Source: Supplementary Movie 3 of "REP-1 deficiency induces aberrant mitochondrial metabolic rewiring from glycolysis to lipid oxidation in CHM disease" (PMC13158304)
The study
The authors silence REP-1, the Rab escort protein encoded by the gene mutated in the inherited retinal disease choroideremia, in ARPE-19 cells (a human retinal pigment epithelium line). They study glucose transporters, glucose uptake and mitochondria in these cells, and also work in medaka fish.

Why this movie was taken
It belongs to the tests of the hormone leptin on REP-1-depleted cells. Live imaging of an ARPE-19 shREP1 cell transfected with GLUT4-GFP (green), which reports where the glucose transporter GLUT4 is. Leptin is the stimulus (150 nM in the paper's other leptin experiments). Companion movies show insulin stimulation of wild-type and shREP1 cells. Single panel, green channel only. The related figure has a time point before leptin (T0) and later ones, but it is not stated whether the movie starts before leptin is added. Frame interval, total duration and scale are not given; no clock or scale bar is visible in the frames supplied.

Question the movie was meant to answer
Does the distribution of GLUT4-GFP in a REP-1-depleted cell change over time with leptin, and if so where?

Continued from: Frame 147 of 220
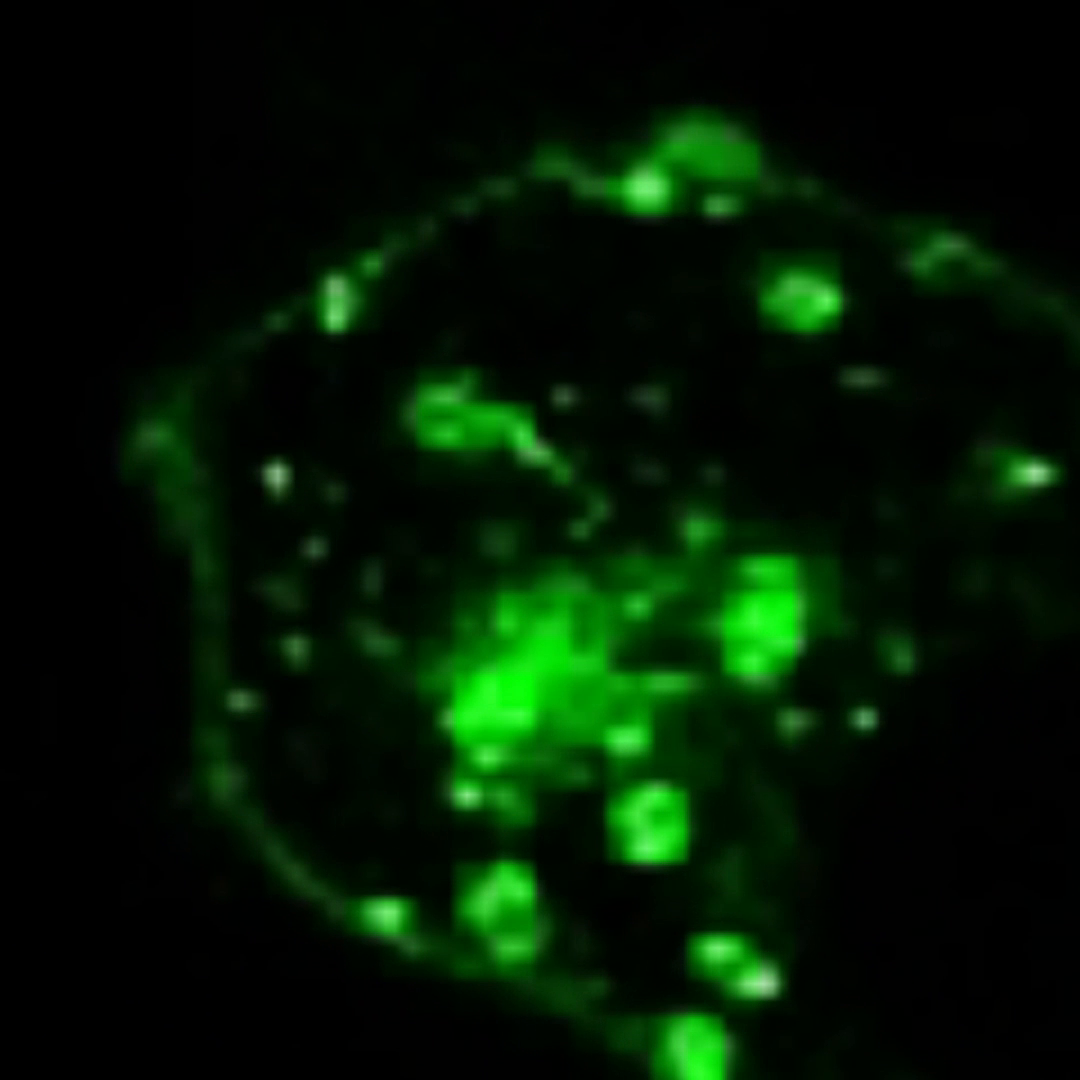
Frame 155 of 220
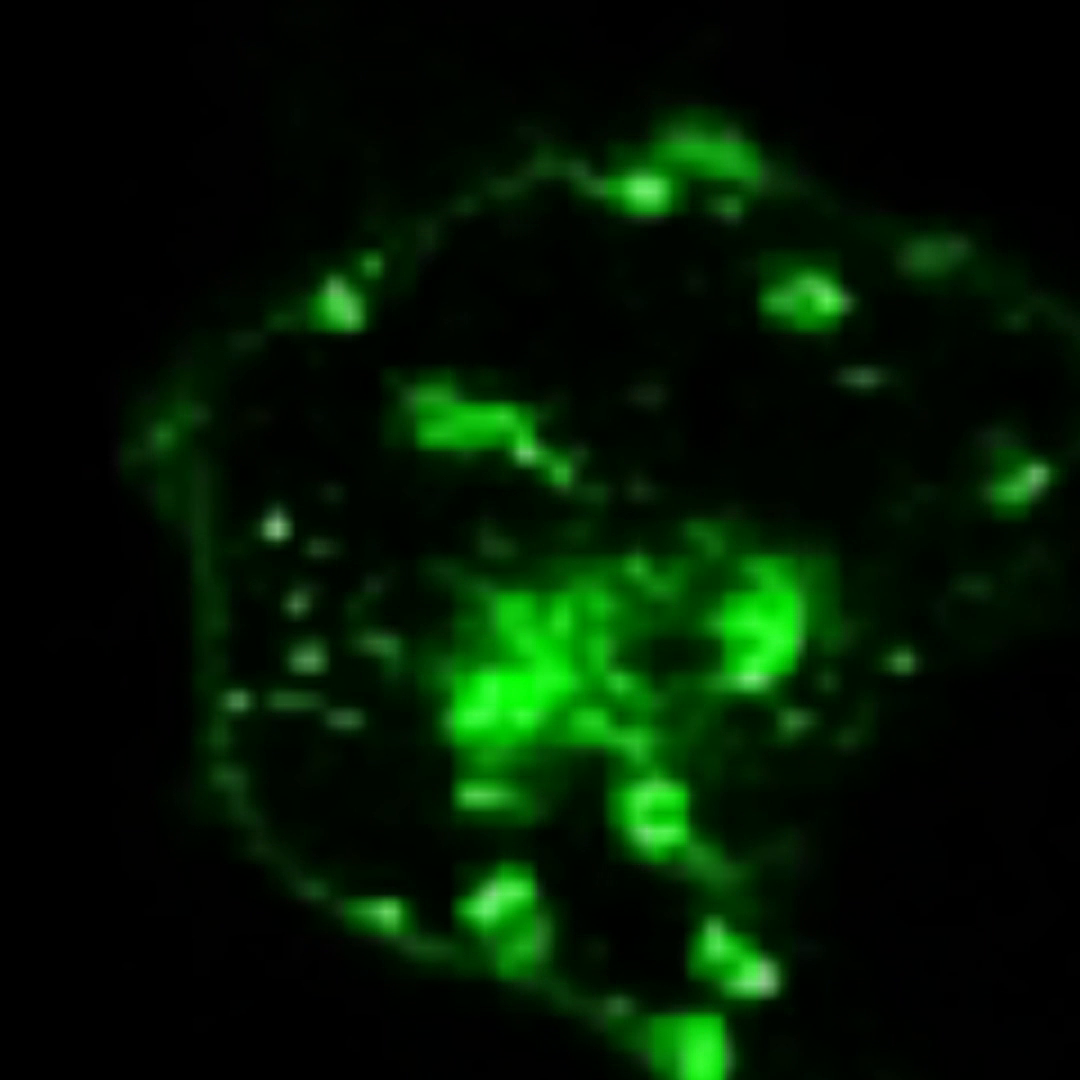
The main GLUT4 store is opening into a looser network and linking to compartments nearer the lower edge, so its membrane is being redistributed among endosomes. In the second image change, its dense flank becomes mesh-like with dark gaps, the straight finger disappears, and a strand now runs to the ring-like body below. That body extends a tail toward the two-lobed compartment beyond. Recycling tubules along microtubules would produce this chain, though a different optical slice through packed vesicles could too.

The compact endosome's thread loses its hooked end in the first change and stays short, so the inward pull I described did not continue; the tip retracted, broke off or left focus.

Along one flank, a bright punctum shifts in the same direction in both changes, roughly parallel to the membrane, suggesting a carrier travelling beneath it. More puncta, two elongated, then lie nearby, possibly carriers in transit, but none visibly fuses. The thin outline shows no cell-wide gain.

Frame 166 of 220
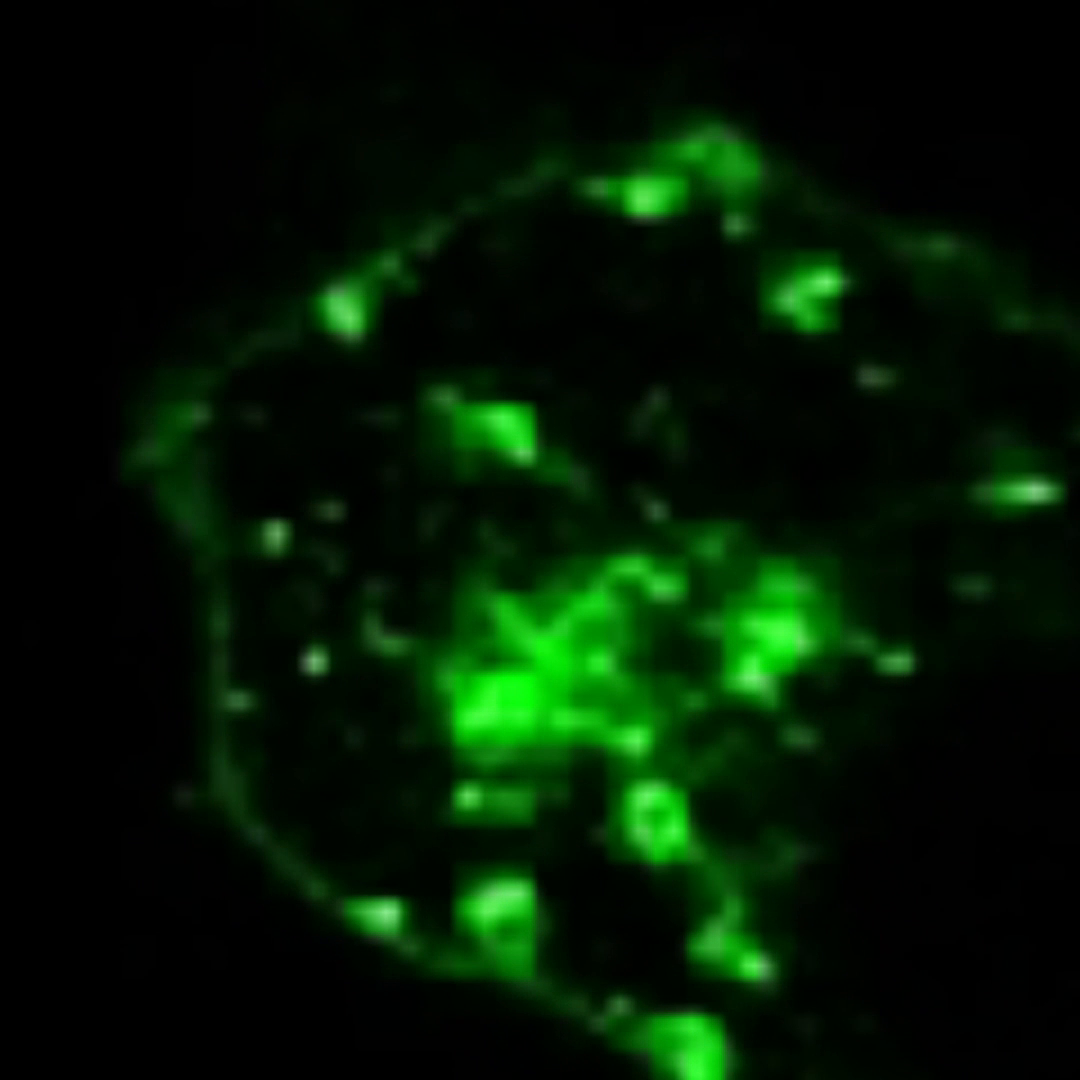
The GLUT4 endosomes are still being rewired internally: the ring-like body strengthens its link to the compartment nearer the lower edge as its link to the main cluster weakens. Its tail lengthens in the first image change, and by the second a thin strand reaches the two-lobed compartment. The strand from the main cluster now ends in a bright punctum above the ring, with a dim gap between. A tubule extending at one end and undergoing fission at the other would do this, though a thin neck could be out of focus. The main cluster resolves into crossing strands and its large neighbour becomes mottled, supporting a tubulovesicular network.

The compact endosome shortens and its beaded thread fades to a faint remnant. Along the flank, several puncta disappear and the brightest one stalls, weakening the idea of sustained transport there. The nearby outline looks smoother, without clear brightening, so delivery remains unproven and there is no cell-wide surface gain.

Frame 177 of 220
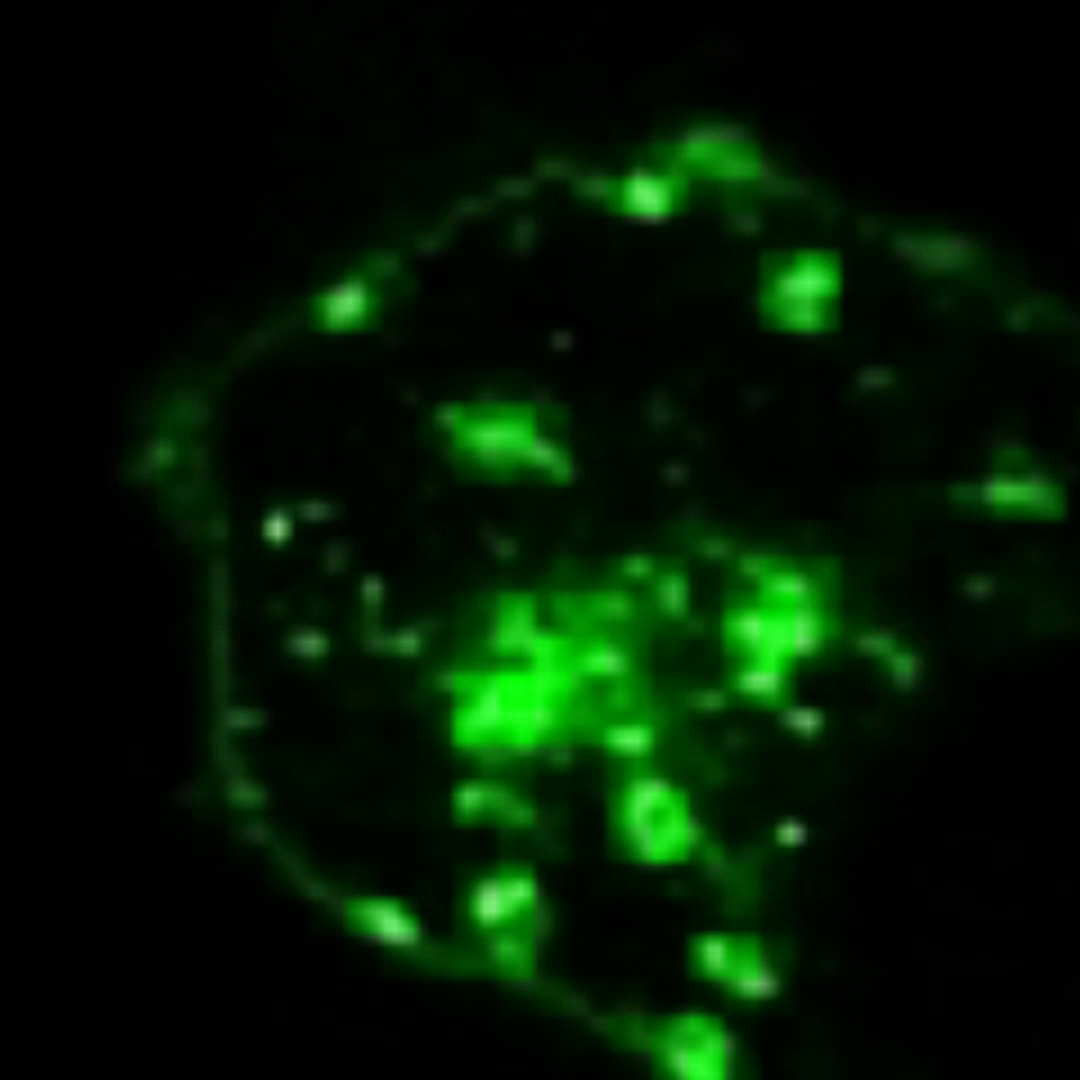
The GLUT4 endosomes reverse their latest connections, so these links behave as short-lived contacts rather than a steady outward route. In the first image change, the ring-like body loses its strand to the two-lobed compartment, which compacts around a dim centre, while its link to the main cluster becomes continuous. In the second, that upper link thins again and a faint tail reappears below. Tubules repeatedly tethering, dividing and regrowing would do this, although necks crossing the focal plane could too.

The main cluster's upper strand breaks into puncta, perhaps carriers separating. Beside the ring, a short chain of puncta appears and is then replaced by one bright punctum, whose direction is unclear.

The large compartment against the lower membrane narrows into a bright inner lobe and a smaller part at the outline, and the nearby edge punctum lengthens along the membrane. Similar flattening reversed earlier, so this does not establish delivery. The large stores remain, with no cell-wide surface gain.

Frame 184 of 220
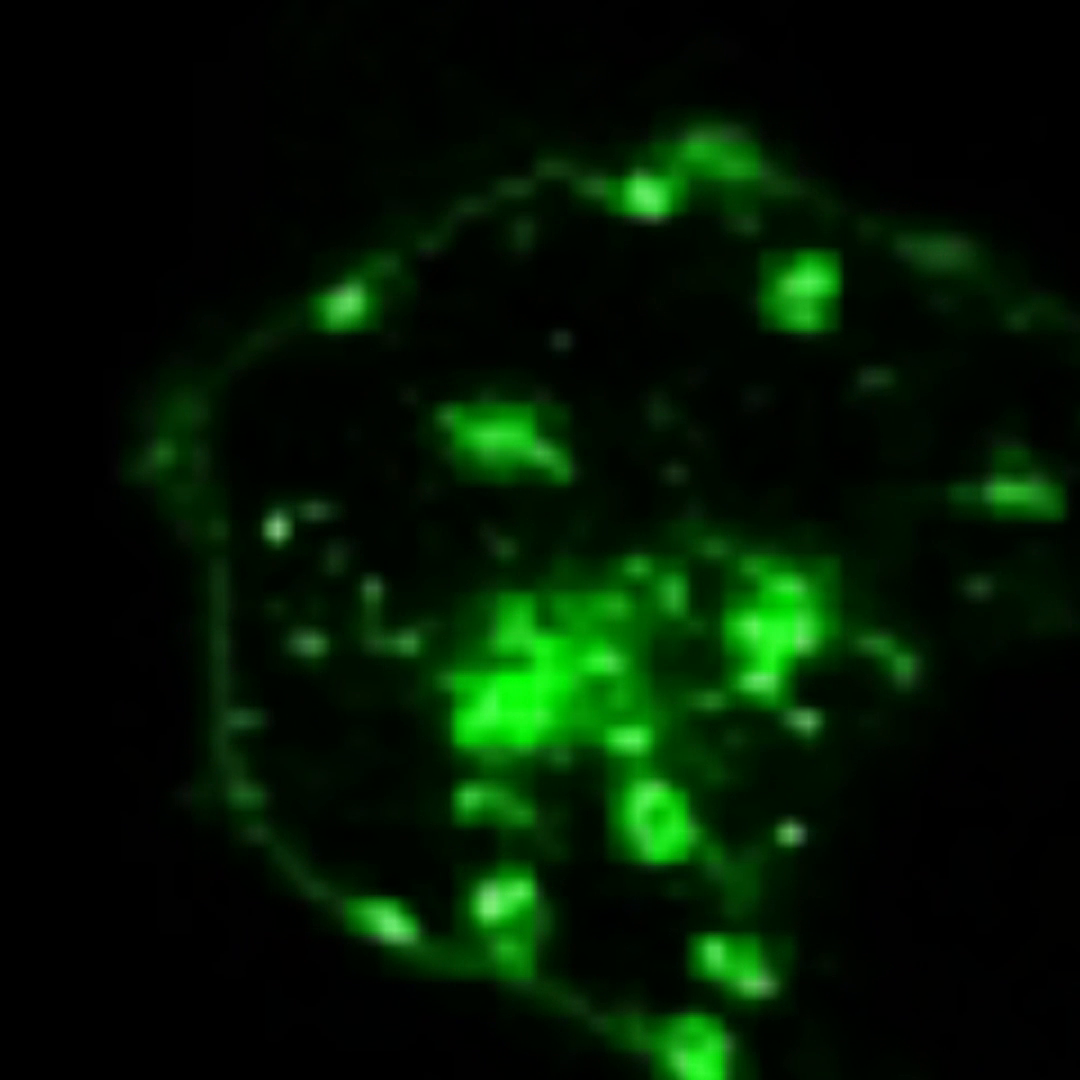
The cell shows no new GLUT4 movement here: the internal stores, the ring-like body with its faint tail, the lone punctum beside it and the structures at the lower membrane all keep their shape and place. Because earlier image changes always altered several compartments at once, a whole cell standing still most likely means that one acquired image is being held, not that traffic has paused. The interval therefore cannot show whether the lengthened edge punctum is spreading into the membrane or will regather as it did before, nor whether the ring's tail will reconnect to the compartment below. The GLUT4 distribution remains as last described, with large internal stores and a thin surface outline, and nothing here adds evidence for or against a response to leptin.

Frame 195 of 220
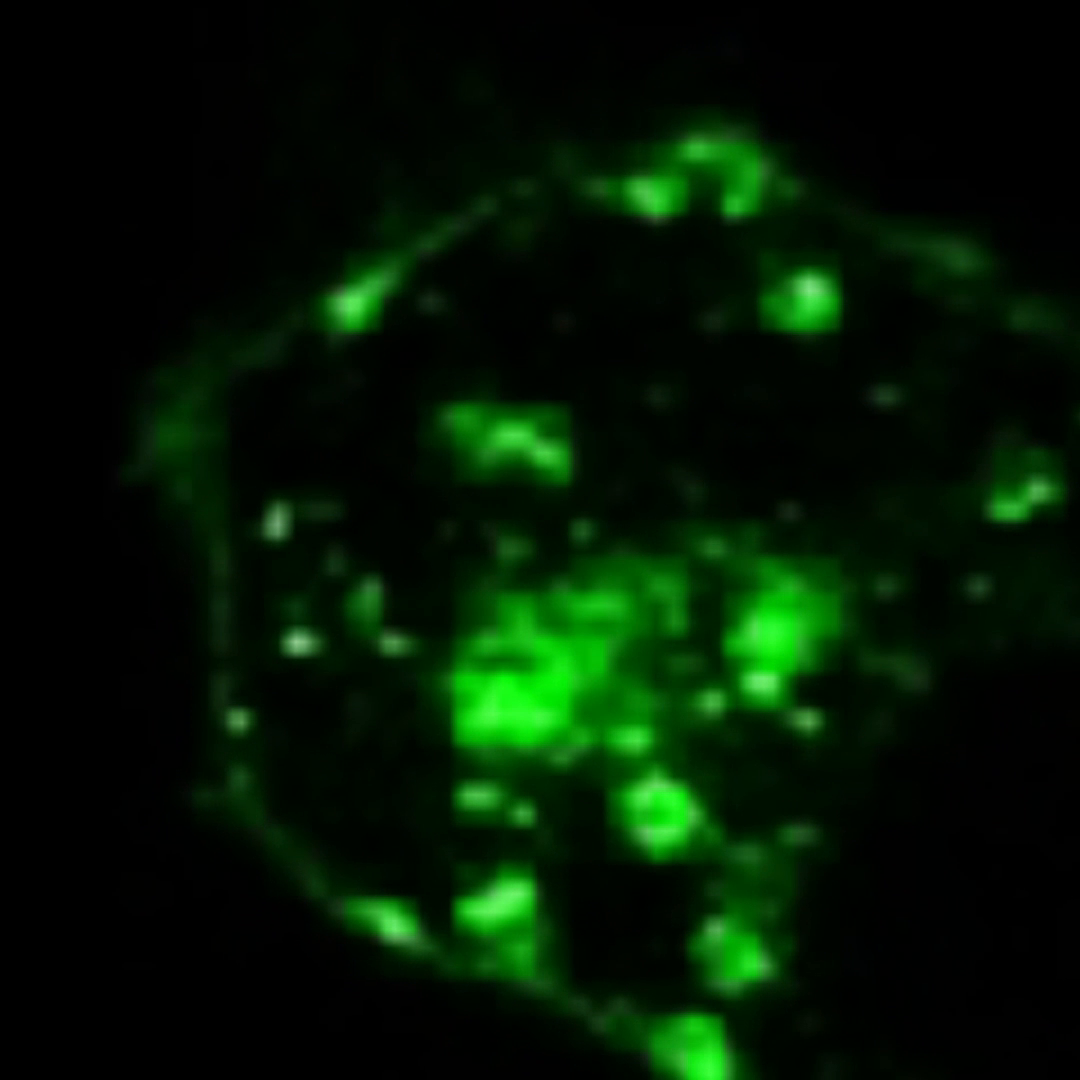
The GLUT4 endosomes briefly gain a side branch and lose it again, which fits short-lived tubules better than a steady export route. In the first image change, the lone punctum beside the ring-like body acquires a thin strand toward the hazy membrane above the lower compartment. In the second, the strand vanishes, the punctum dims and shifts, and the ring-like body's own faint tail returns. Tubule capture and release would do this, as would a strand crossing the focal plane. Below the main cluster, a curved structure flattens, then splits into two puncta, consistent with fission.

At the surface, the upper-flank punctum again lengthens along the membrane, the top patch curls into a hook, and a faint streak on the side flank becomes a compact punctum at the outline, possibly docking. The lengthened lower-edge punctum has not regathered, so it may be more stably associated there, but its signal does not spread further. The thin outline shows no cell-wide gain.

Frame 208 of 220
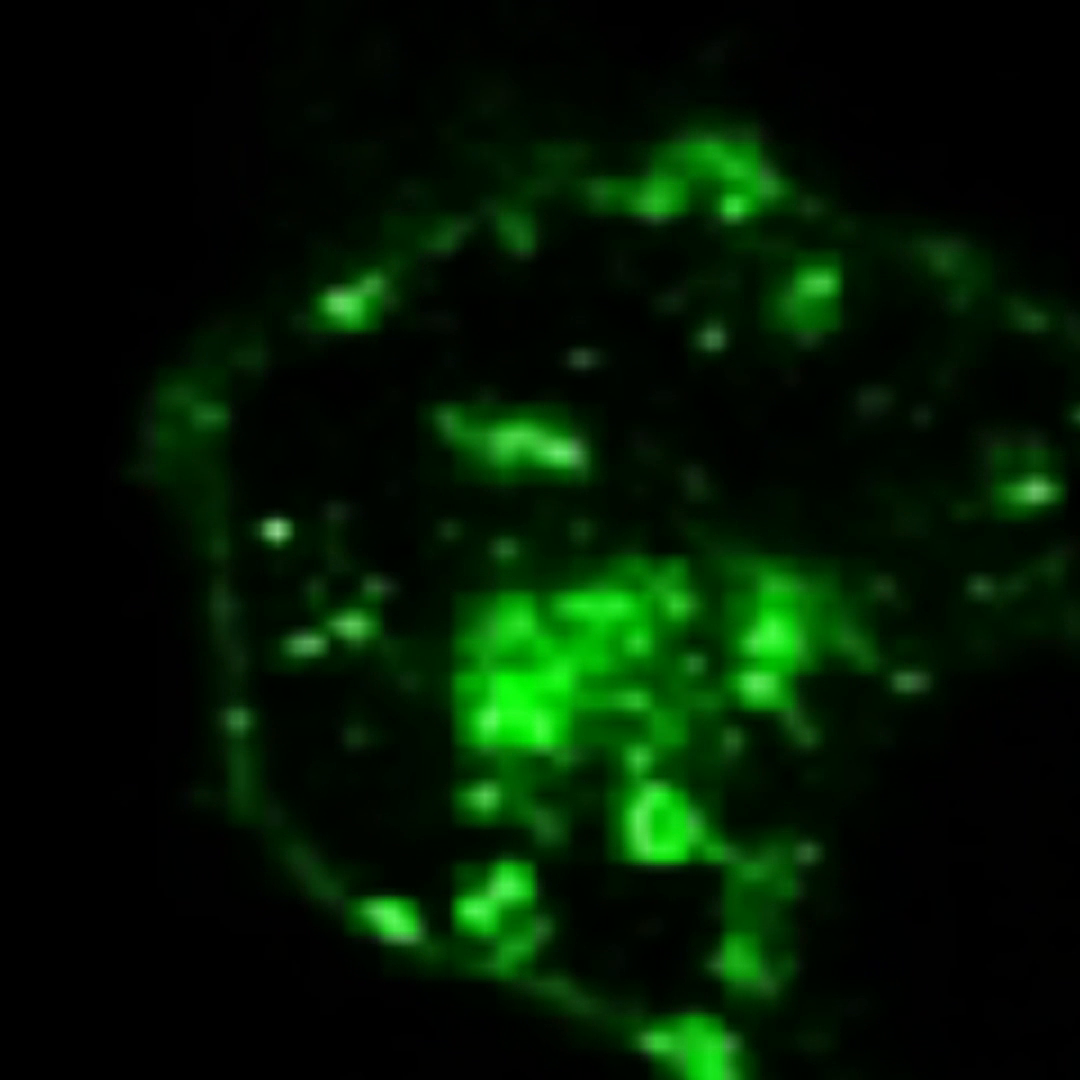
The main GLUT4 store makes another temporary link to the ring-like body, repeating the earlier pattern of connection and separation. In the first image change a curved strand joins them; it is shorter and straighter but continuous in the second, and in the third it is reduced to a punctum above the ring. A tubule that tethers, tightens and divides would do this, though the neck could have left focus. The ring keeps its dim centre throughout, supporting a hollow endosome, and its tail now meets hazy signal leading to the dimmer compartment below. The main cluster's flank loosens into a mesh again, while the compact endosome stretches into a rod.

At the surface, the lower-edge punctum and the upper-flank patch keep their lengthened shapes through all three image changes. They neither regather nor spread further, so they look stably held at the membrane, as tethered vesicles, transporter retained in clusters after fusion, or membrane folds would be. The side-flank punctum also stays at the outline without spreading. The outline shows no cell-wide gain.

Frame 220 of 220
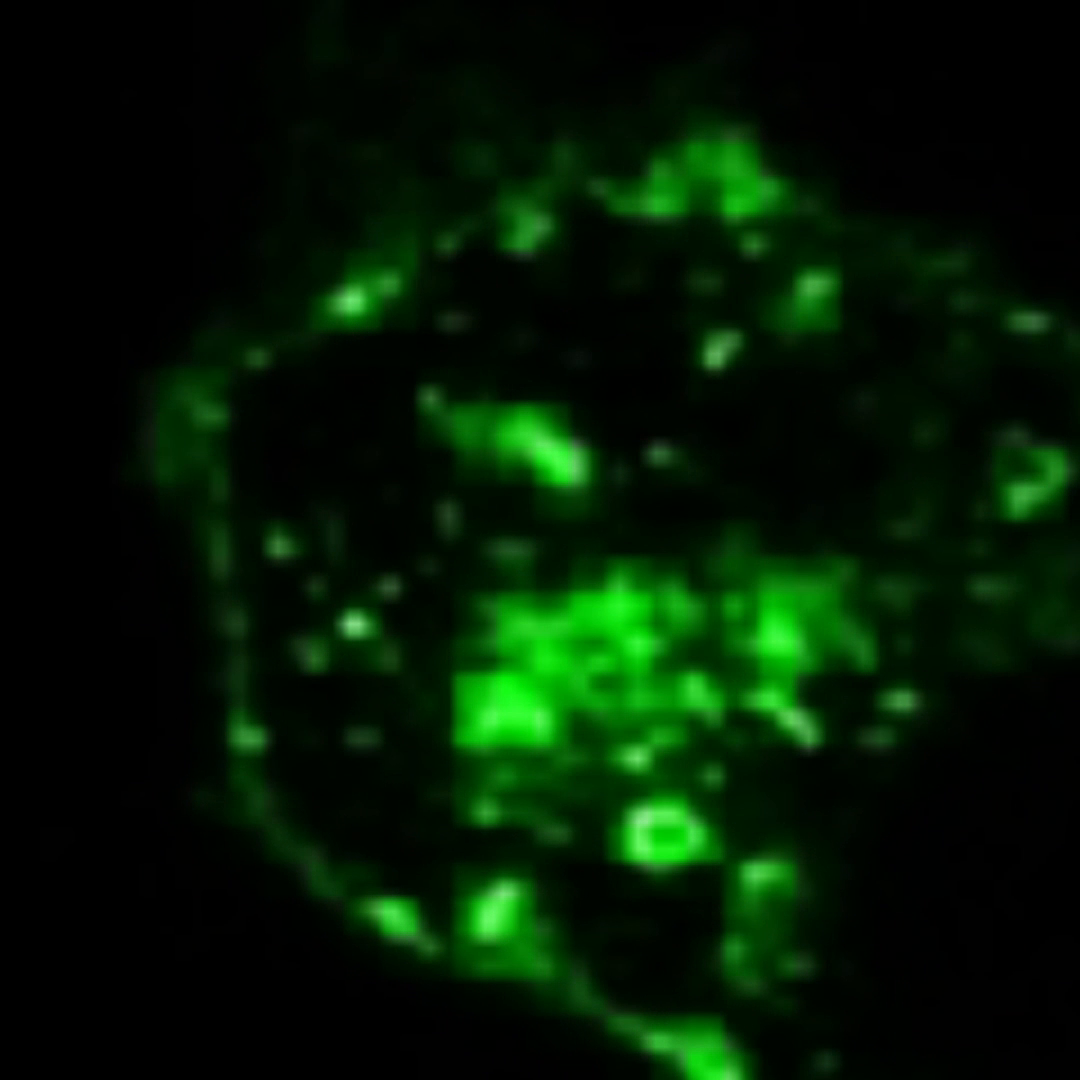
The ring-like endosome ends the movie cut off from its neighbours again, another reversal of its links to the main store. In the first image change its tail to the dimmer lower compartment disappears, while a strand from the main cluster stops at a punctum just short of it. In the second, the strand is reduced to puncta and the endosome is a slightly oval ring with a dim centre, as expected if its tubules had divided or retracted. Necks leaving focus remain possible. The cluster's large neighbour meanwhile extends a short finger, so remodelling continues elsewhere.

At the surface, the outline along the upper flanks breaks up and faint haze beyond it brightens, as a ruffling or flattening margin might show. The lower-edge punctum gains a thin tail along the outline and the side-flank punctum enlarges slightly, but similar changes reversed before. Across the movie, GLUT4 in this REP-1-depleted cell is mobile but shows no sustained shift from internal stores to the plasma membrane: the edge holds about a sixth of the signal at both start and end. Without a known pre-leptin image or matched control, and with one optical section, a small or slow leptin response cannot be excluded.

